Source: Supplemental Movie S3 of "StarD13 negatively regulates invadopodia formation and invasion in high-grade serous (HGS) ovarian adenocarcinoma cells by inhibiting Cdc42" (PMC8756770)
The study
The authors knock down StarD13, a GTPase-activating protein for Rho GTPases, in human ovarian cancer cell lines and test migration, adhesion, protrusion, invasion and invadopodia (actin-rich structures that degrade matrix).

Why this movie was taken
It is a control for live imaging of Cdc42. SKOV-3 ovarian adenocarcinoma cells received Luciferase (control) siRNA, then a Cdc42 FRET biosensor. Left panel: CFP, the donor, displayed in green. Right panel: YFP, the acceptor, displayed in yellow. Both show the same field. Each single channel mainly reports where the biosensor is; Cdc42 activation is calculated separately as the FRET/CFP ratio, which is not shown here. The paper treats small biosensor-rich dots as potential invadopodia. Widefield fluorescence; label says 60X objective (the methods say 63X). The printed clock runs from 00:00:00 to 00:02:20, read as 2 min 20 s, in 15 frames (about 10 s apart). No scale bar.

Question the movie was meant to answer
Where is the Cdc42 biosensor in a control cell, and does its distribution change over time?

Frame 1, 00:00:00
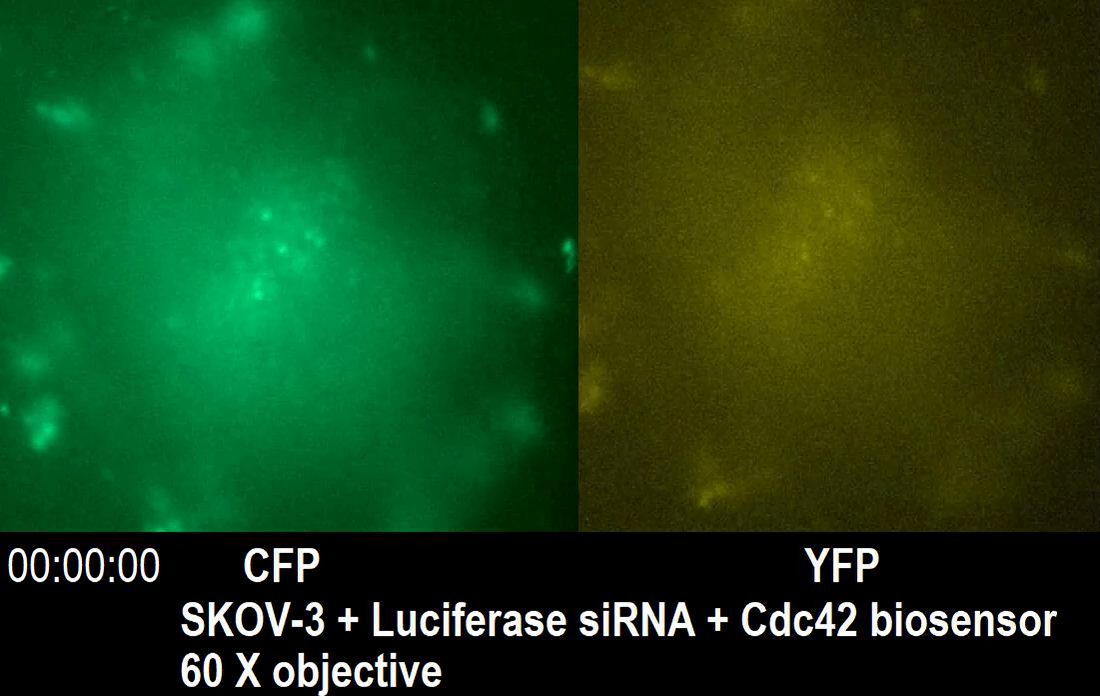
Cdc42 is a small GTPase that switches between an active GTP-bound form at membranes and an inactive GDP-bound form, much of which is held in the cytosol by GDI. Exchange factors turn it on; GAPs such as StarD13 speed GTP hydrolysis and turn it off. In other invasive cells, active Cdc42 drives N-WASP and Arp2/3 to build the branched actin of filopodia and invadopodia. Because Luciferase siRNA has no intended target in these cells, StarD13 should be intact here, giving the baseline for knockdown.

At the start, this SKOV-3 cell holds much of its biosensor in a broad diffuse pool, brightest centrally, where the cell is probably thickest and widefield collects most out-of-focus light. Several small puncta cluster within that central region, and irregular patches lie around the periphery. The main puncta and several patches recur in the dimmer YFP channel with the same arrangement, slightly offset, so these sites probably carry intact sensor.

The central puncta could be invadopodia, which often form beneath the cell body, but endosomes, Golgi-derived vesicles or sensor aggregates would look similar without an actin or matrix-degradation marker. The patches may be ruffles, adhesive edges or cell fragments. Brightness here reports sensor location, not Cdc42 activity; the next two minutes test its stability.

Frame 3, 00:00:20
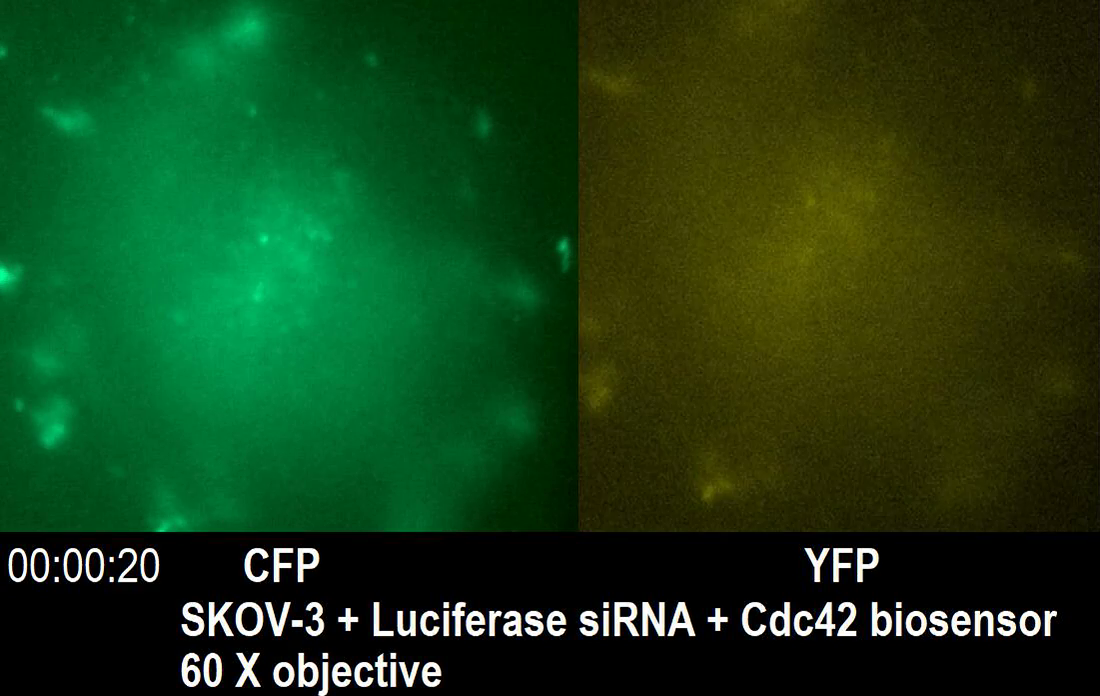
The sensor's bulk distribution holds, but its small pools are mobile. The uppermost central punctum moves in the same direction over both 10 s steps, toward a lower punctum that stays nearly in place; YFP shows the same displacement. Another central punctum fades by 10 s and is lost by 20 s, and a new dot appears outside the cluster. Because neighbouring puncta do not share this travel, field drift alone cannot explain it. Directed motion favours vesicle transport for that punctum, since invadopodia in other cells usually stay anchored at the matrix for minutes. The fading could be disassembly, movement out of focus or bleaching.

Peripheral patches all around the field creep slightly inward in both channels. This could be actomyosin retraction of the cell margin, which would fit edges or adhesive remnants still attached to it, though a focus or scale change could mimic convergence. The mild overall dimming, clearest in YFP, probably reflects bleaching and says nothing about Cdc42 activity.

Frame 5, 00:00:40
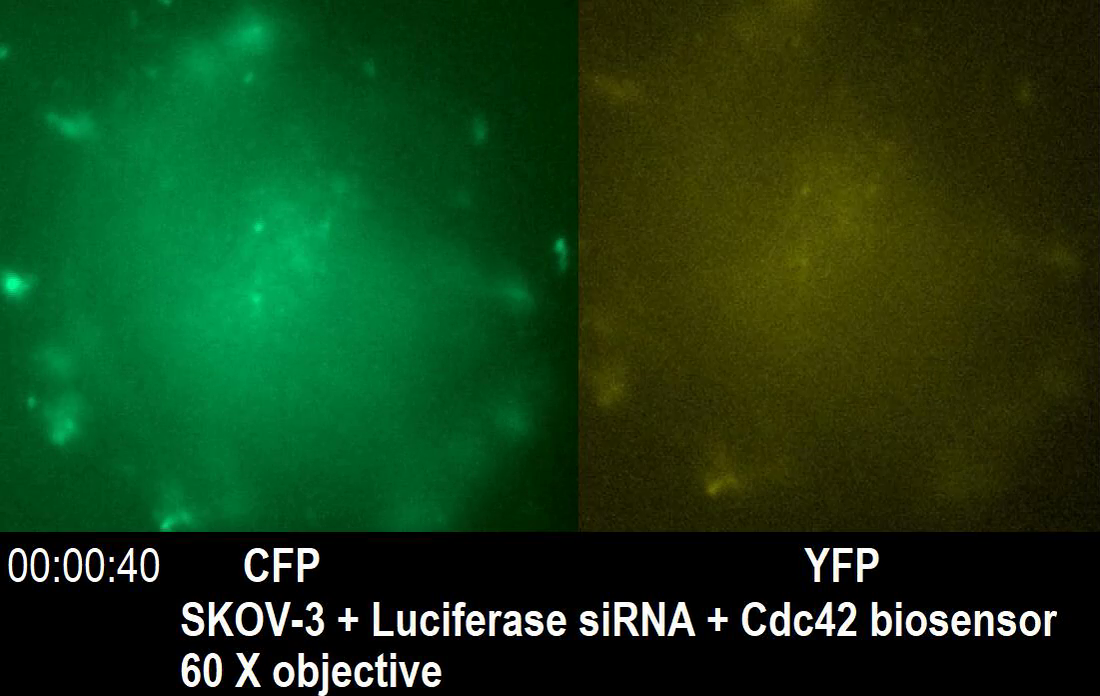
Small sensor-bearing compartments keep shuttling through a cell whose bulk sensor pool stays put. The upper central punctum has reversed: it now moves away from the lower one over both 10 s steps, in CFP and YFP alike, while the lower punctum barely shifts. A separate dot between the cluster and the upper margin jumps outward in the first 10 s, then slows. Back-and-forth travel and a burst followed by a pause are typical of motor-driven vesicles in other cells, strengthening that reading for these two; the stationary punctum remains a candidate for an invadopodium or a docked vesicle.

The granular cluster beside the upper punctum sharpens at 30 s and softens by 40 s, which could be dispersal or slight refocusing. Peripheral patches continue inward on all sides, but unevenly: on the faster flank, neighbouring patches have travelled two to three times as far as one another since the start. A uniform scale change with drift would not separate neighbours like that, so uneven retraction of the margin under actomyosin tension is now the better reading, although tension itself is not reported here. The outward-moving dot runs against this convergence, so its motion is its own.

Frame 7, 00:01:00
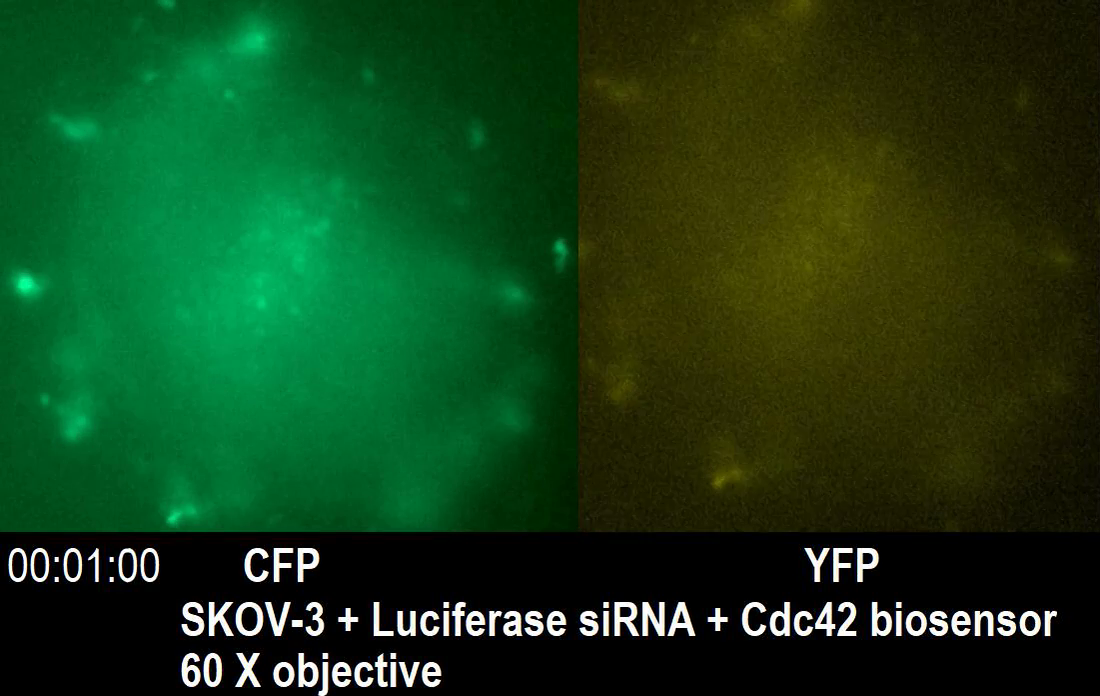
The cell's small sensor pools turn over within seconds while its diffuse pool keeps its overall distribution. The upper central punctum goes from bright to at most a faint remnant in one 10 s step, in both channels. The lower punctum persists and neighbouring granules stay visible, so neither bleaching nor whole-field defocus explains the loss. A vesicle moving in depth or releasing sensor to the cytosol is probable; rapid disassembly is possible but would be unusual for a mature invadopodium, which in mouse fibroblasts lasts about 17 min on average (PMC5388532).

The dot near the upper margin turns back obliquely inward, then almost stops, again fitting motor-driven transport with pauses. The lower punctum dims slightly but stays near its site, and a faint new dot emerges to one side of it by 60 s, where none stood out at 40 s. That could be a vesicle arriving or a new site assembling.

The peripheral patches keep their forms while creeping inward, fastest on the same flank. Neighbours there differ still more in distance travelled, and no single scale change plus drift fits them all, so the margin is probably retracting by different amounts along its length.

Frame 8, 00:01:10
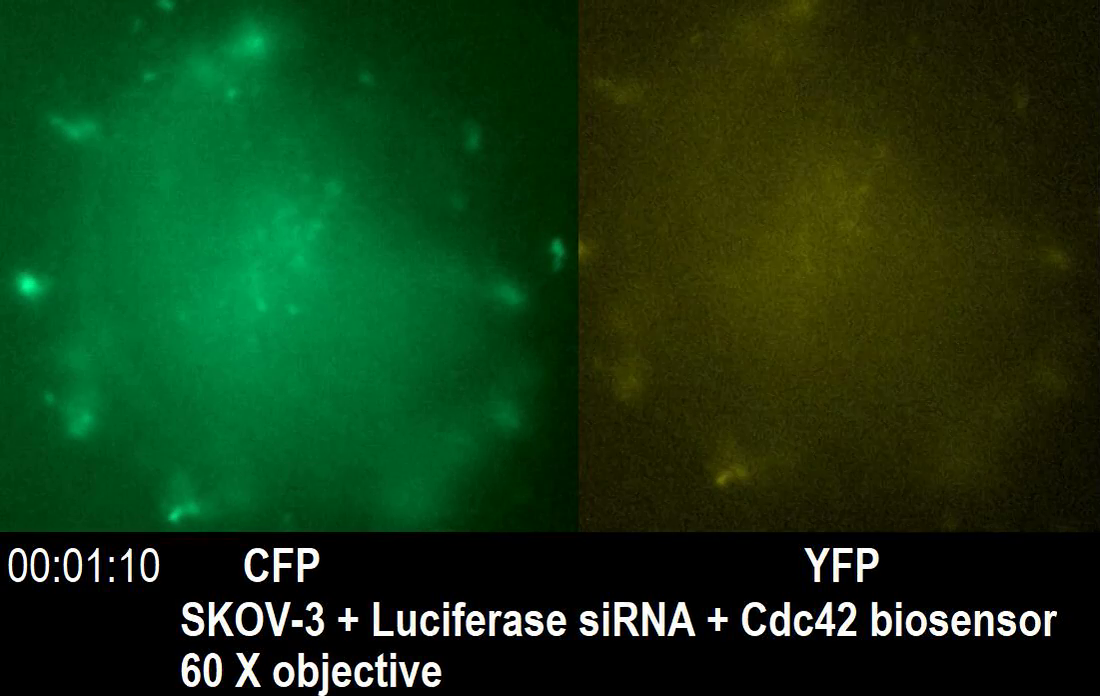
A second small sensor pool is building up beside the lower punctum while the lower punctum itself changes shape. The neighbouring dot, faint at 60 s, strengthens in place and now rivals the lower punctum, which has stayed near its site but dims in CFP and is hard to pick out in YFP. Opposite changes in two close neighbours argue against bleaching or whole-field defocus alone. The new dot could be a vesicle docking or rising into focus, or an invadopodium starting to assemble; its fixed position makes it worth following.

The faint dot just above the lower punctum has given way to a thin streak running up from it. The streak could be a membrane tubule from an endosome or a vesicle smeared by movement during exposure; it weakens the invadopodium reading of that punctum without excluding it.

The granules farther up the cluster largely stay in place, and the dot near the upper margin remains paused. The central diffuse pool is unchanged in layout. The peripheral patches continue inward from both flanks with little change in form, and neighbours on the faster flank still advance by unequal amounts, as uneven retraction would give.

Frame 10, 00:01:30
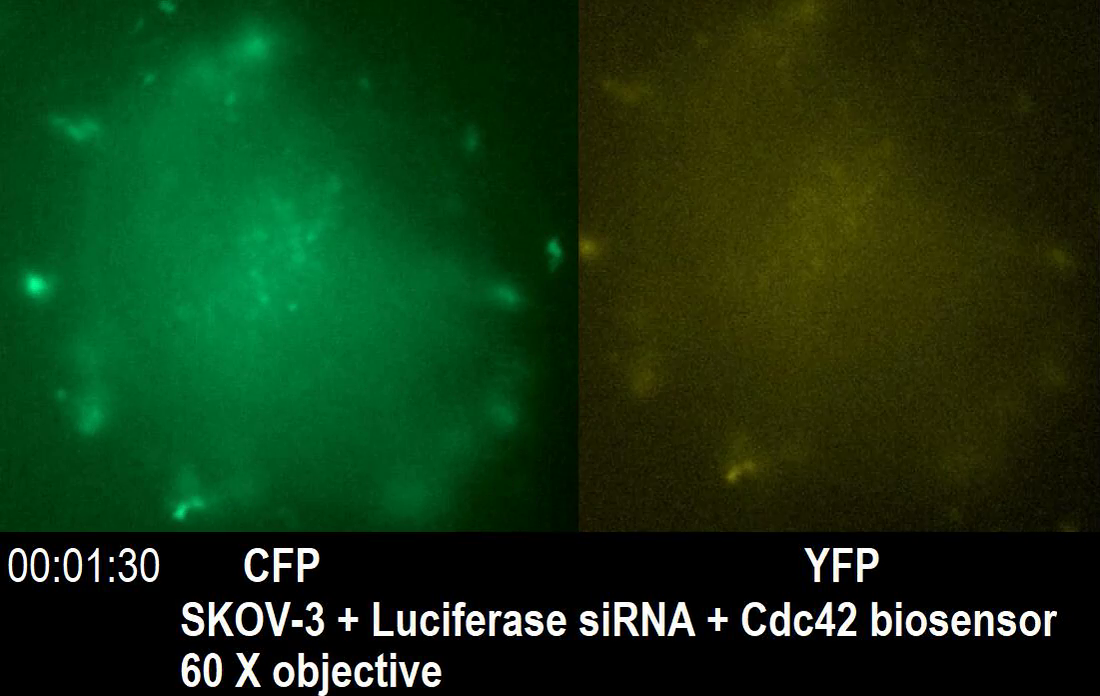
The sensor-bearing structure beside the newly formed dot is probably an elongated endosome or tubule that is breaking up or changing shape. Its streak persists at 80 s, so the motion blur within a single exposure that I suggested earlier is now unlikely. By 90 s, separate dots lie along the same line. In cells expressing Toca-1 and N-WASP, Cdc42-bearing tubules and vesicles interconvert this way (PMC2921345), but a row of vesicles moving apart or shifting in depth would look similar. The lower punctum also edges upward along that line, a little more than its neighbour does, so its anchoring is looser than I described, further weakening the invadopodium reading. The neighbour meanwhile grows sharper and brighter against its surroundings and stays compact, so the stationary, accumulating site is now this one. YFP is too faint to check this sequence.

Granules through the central cluster look crisper at 90 s as the diffuse pool dims. Both channels drop together in that one step after rising in the one before, so a change in illumination plus slight refocusing probably explains much of it, and this need not mean new recruitment of sensor. The pool keeps its central layout. Patches on the faster flank continue inward, more slowly by 90 s, while those opposite creep only slightly, as a retraction running down would give.

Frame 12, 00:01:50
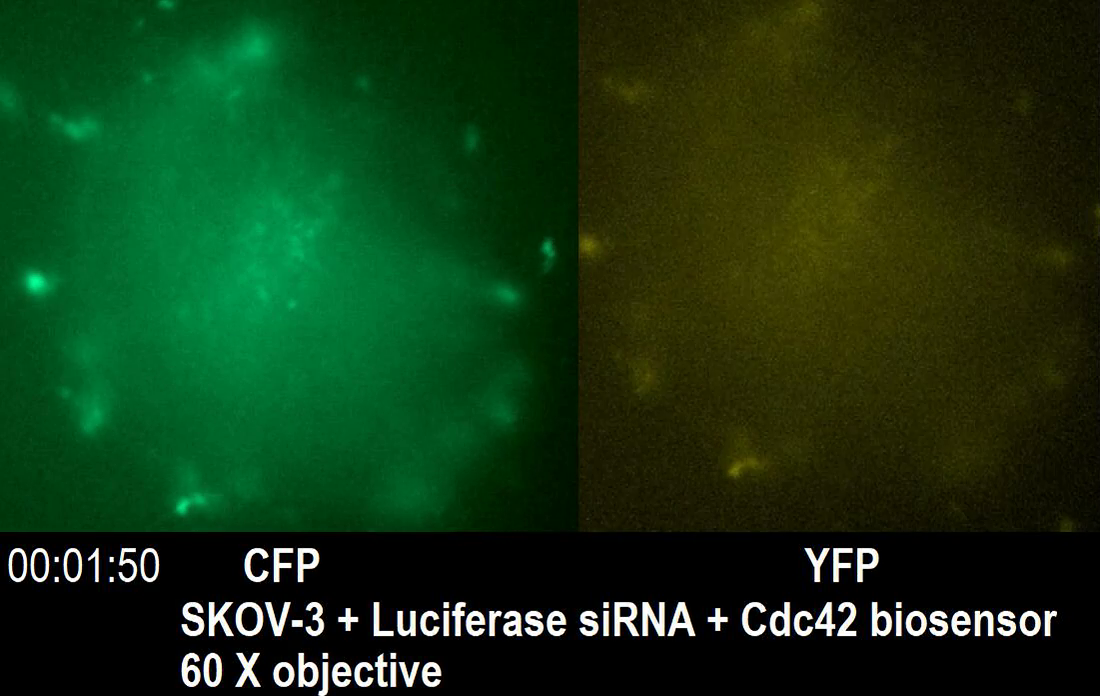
The margin's inward retraction is stalling. On the flank that had moved fastest, most patches barely advance by 100 s and have stopped or slipped back slightly by 110 s. On the slower flank, the outermost patch instead moves inward, mostly in the last 10 s, while the patch just inside it stays put. That mismatch argues against scale change plus drift. It suggests that the outer patch moves on its own, as the tip of a thin retraction fibre or a loosely attached fragment might. A blurred patch also appears at the edge of the field on the opposite flank by 110 s; it could be a protrusion or drifting material, and YFP does not cover that spot.

The tubule-like structure is losing its separate dots. The row seen at 90 s is resolved less clearly by 100 s, and by 110 s mainly a short, dim streak remains where the lower punctum was, while its neighbour still stands out as a compact, stationary dot. Vesicles dispersing or shifting in depth would explain this, but completed fission is not shown. The paused dot near the upper margin also becomes a faint oblique streak, perhaps a vesicle stretching or resuming movement. Neither streak behaves like a stably anchored invadopodium; the neighbour better fits one, or a docked vesicle. The central pool keeps its layout.

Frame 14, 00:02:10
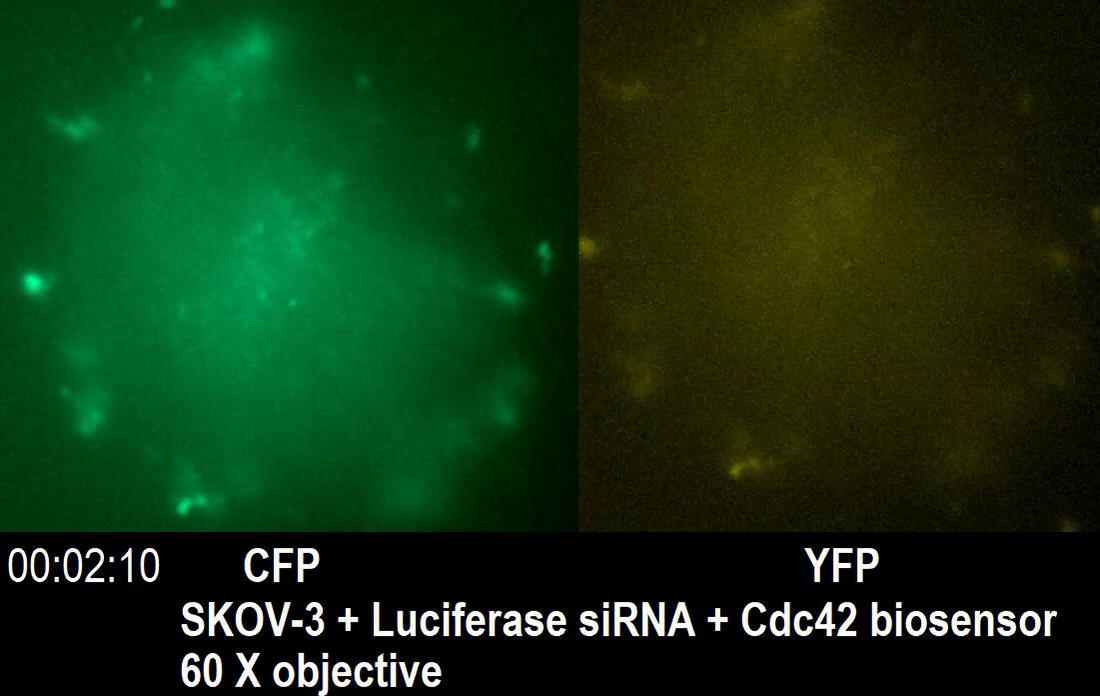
The cell's margin stays stalled and begins to give a little. Most peripheral patches on both flanks hold station or edge slightly outward by 130 s, with the clearest slip back on the flank that had retracted fastest. This could be relaxation of actomyosin tension, but the shifts are small. The outermost patch on the slower flank still creeps inward while its inner neighbour stays put, so it probably moves independently, as a local edge, fibre tip or loose fragment.

The blurred patch that appeared at the edge of the field beyond the faster flank is gone within 10 s, so my suggestion of a protrusion now looks unlikely. Another faint blur near the upper margin at 120 s is also brief, consistent with material drifting past, though its identity is uncertain.

The short streak at the lower punctum's site resolves into a compact dot again by 130 s, favouring a changing endosome or a vesicle shifting in depth over a completed breakup. Its neighbour remains compact and in place. The diffuse central pool keeps its layout.

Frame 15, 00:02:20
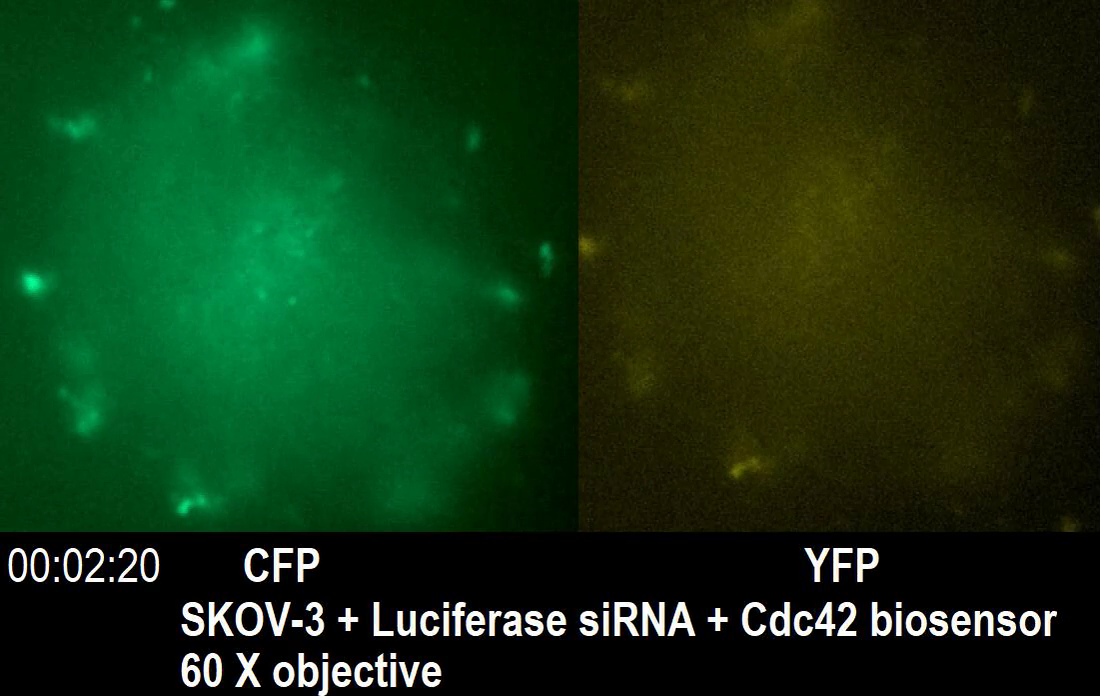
The cell ends the sequence with its sensor distribution nearly steady. The patches on both flanks hold station or edge very slightly outward, and the outermost one on the slower flank no longer creeps inward. The margin's inward movement has therefore not resumed, which would fit reduced actomyosin tension, although shifts this small could also be a change in focus.

The lower punctum and its neighbour stay compact and in place, while granules farther up the cluster soften a little, as slight refocusing would do. The neighbour, which built up from about 60 s and has hardly moved since, is now the better invadopodium candidate; the lower punctum's earlier streak-like changes still fit an endosome better.

Over 140 s, this control cell keeps a stable, centrally weighted diffuse pool, with mobile or transient puncta within it and longer-lived patches around a margin that drew in and then stalled. A companion movie maps the FRET/CFP ratio of what is evidently this cell for the first 70 s, and its travelling upper punctum appears there as a high-ratio spot, consistent with active Cdc42 but open to error from small offsets between channels. Identifying invadopodia still needs actin or matrix-degradation markers.

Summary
Cdc42 cycles between active, membrane-bound GTP and inactive GDP forms, with GAPs such as StarD13 switching it off. In other invasive cells, active Cdc42 drives Arp2/3-dependent actin assembly. This control SKOV-3 cell keeps most of its biosensor in a broad, centrally weighted diffuse pool that dims, probably by bleaching with some flicker in illumination, but holds its layout from 0 to 140 s.

Within it, small pools change in seconds. One central punctum moves toward a lower one by 20 s, reverses by 40 s and drops to a faint remnant by 50 s; another dot moves outward, turns back and pauses. These probably are transport vesicles. The lower punctum becomes streak-like around 70–110 s, then is compact again by 130 s. Beside it a new dot emerges by 60 s, strengthens to about 90 s and then stays in place to the end.

Longer-lived peripheral patches move inward until about 90–100 s, then stop or edge slightly outward. Neighbouring patches travel very different distances, so uneven retraction of the margin fits better than a focus or scale change. The outermost patch, on the slower flank, moves on its own until about 130 s.

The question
The movie answers this largely for location. The biosensor lies in a stable, centrally weighted diffuse pool, in small central puncta and in peripheral patches (0 and 140 s). Fine distribution does change: the upper central punctum, bright at 0 and 40 s, is only a weak spot from 50 s; the lower one changes form between 70 and 140 s; and a new stationary dot is added from about 60 s. Early YFP confirms the main puncta, but later YFP is too dim to follow them. Widefield blur leaves membrane association unresolved. Neither channel alone shows where Cdc42 is active. A companion ratio movie of evidently the same cell, covering 0–70 s, shows the upper punctum as a high-ratio spot, and its analysis outline has the larger patches at or near its corners, with the outermost patch outside it. No marker identifies invadopodia, and one cell over 140 s cannot define normal control behaviour.

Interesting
1. The punctum with a high FRET/CFP ratio in the companion movie is the one that travels, reverses and fades within 50 s, whereas invadopodia in mouse fibroblasts last about 17 min on average (PMC5388532). Active Cdc42 may therefore ride on a vesicle; Cdc42 works with N-WASP on motile vesicles and tubules in other cells (PMC2921345). Counting dots could overestimate invadopodia, and the stationary dot from 60 s is the better candidate. Confidence: moderate for transport, low for activity, because small offsets between channels can distort the ratio of a small dot. Test: image with Rab5 or Rab11 and TKS5 or cortactin over fluorescent gelatin, with simultaneous CFP and FRET capture, and add nocodazole.

2. Patches converge by roughly a tenth of the cell's radius on average, then stall near 90–100 s. The cell may contract and relax, perhaps in response to illumination. A StarD13-knockdown cell in a companion movie shows no such convergence, but one cell each cannot assign that to StarD13. Confidence: moderate for retraction, low for its cause. Test: use fixed fiducial beads, a membrane marker, varied light dose and blebbistatin in many cells.

3. Many peripheral patches keep their forms for 140 s, whereas ruffles in other cells usually remodel faster. Those at the outline's corners may be adhesive tips of the retracting margin, and the outermost one a fibre remnant or shed fragment. Confidence: moderate that most are not active ruffles, low for identity. Test: use membrane, paxillin and actin labels, and photobleach individual patches to see whether the sensor exchanges with the cell.

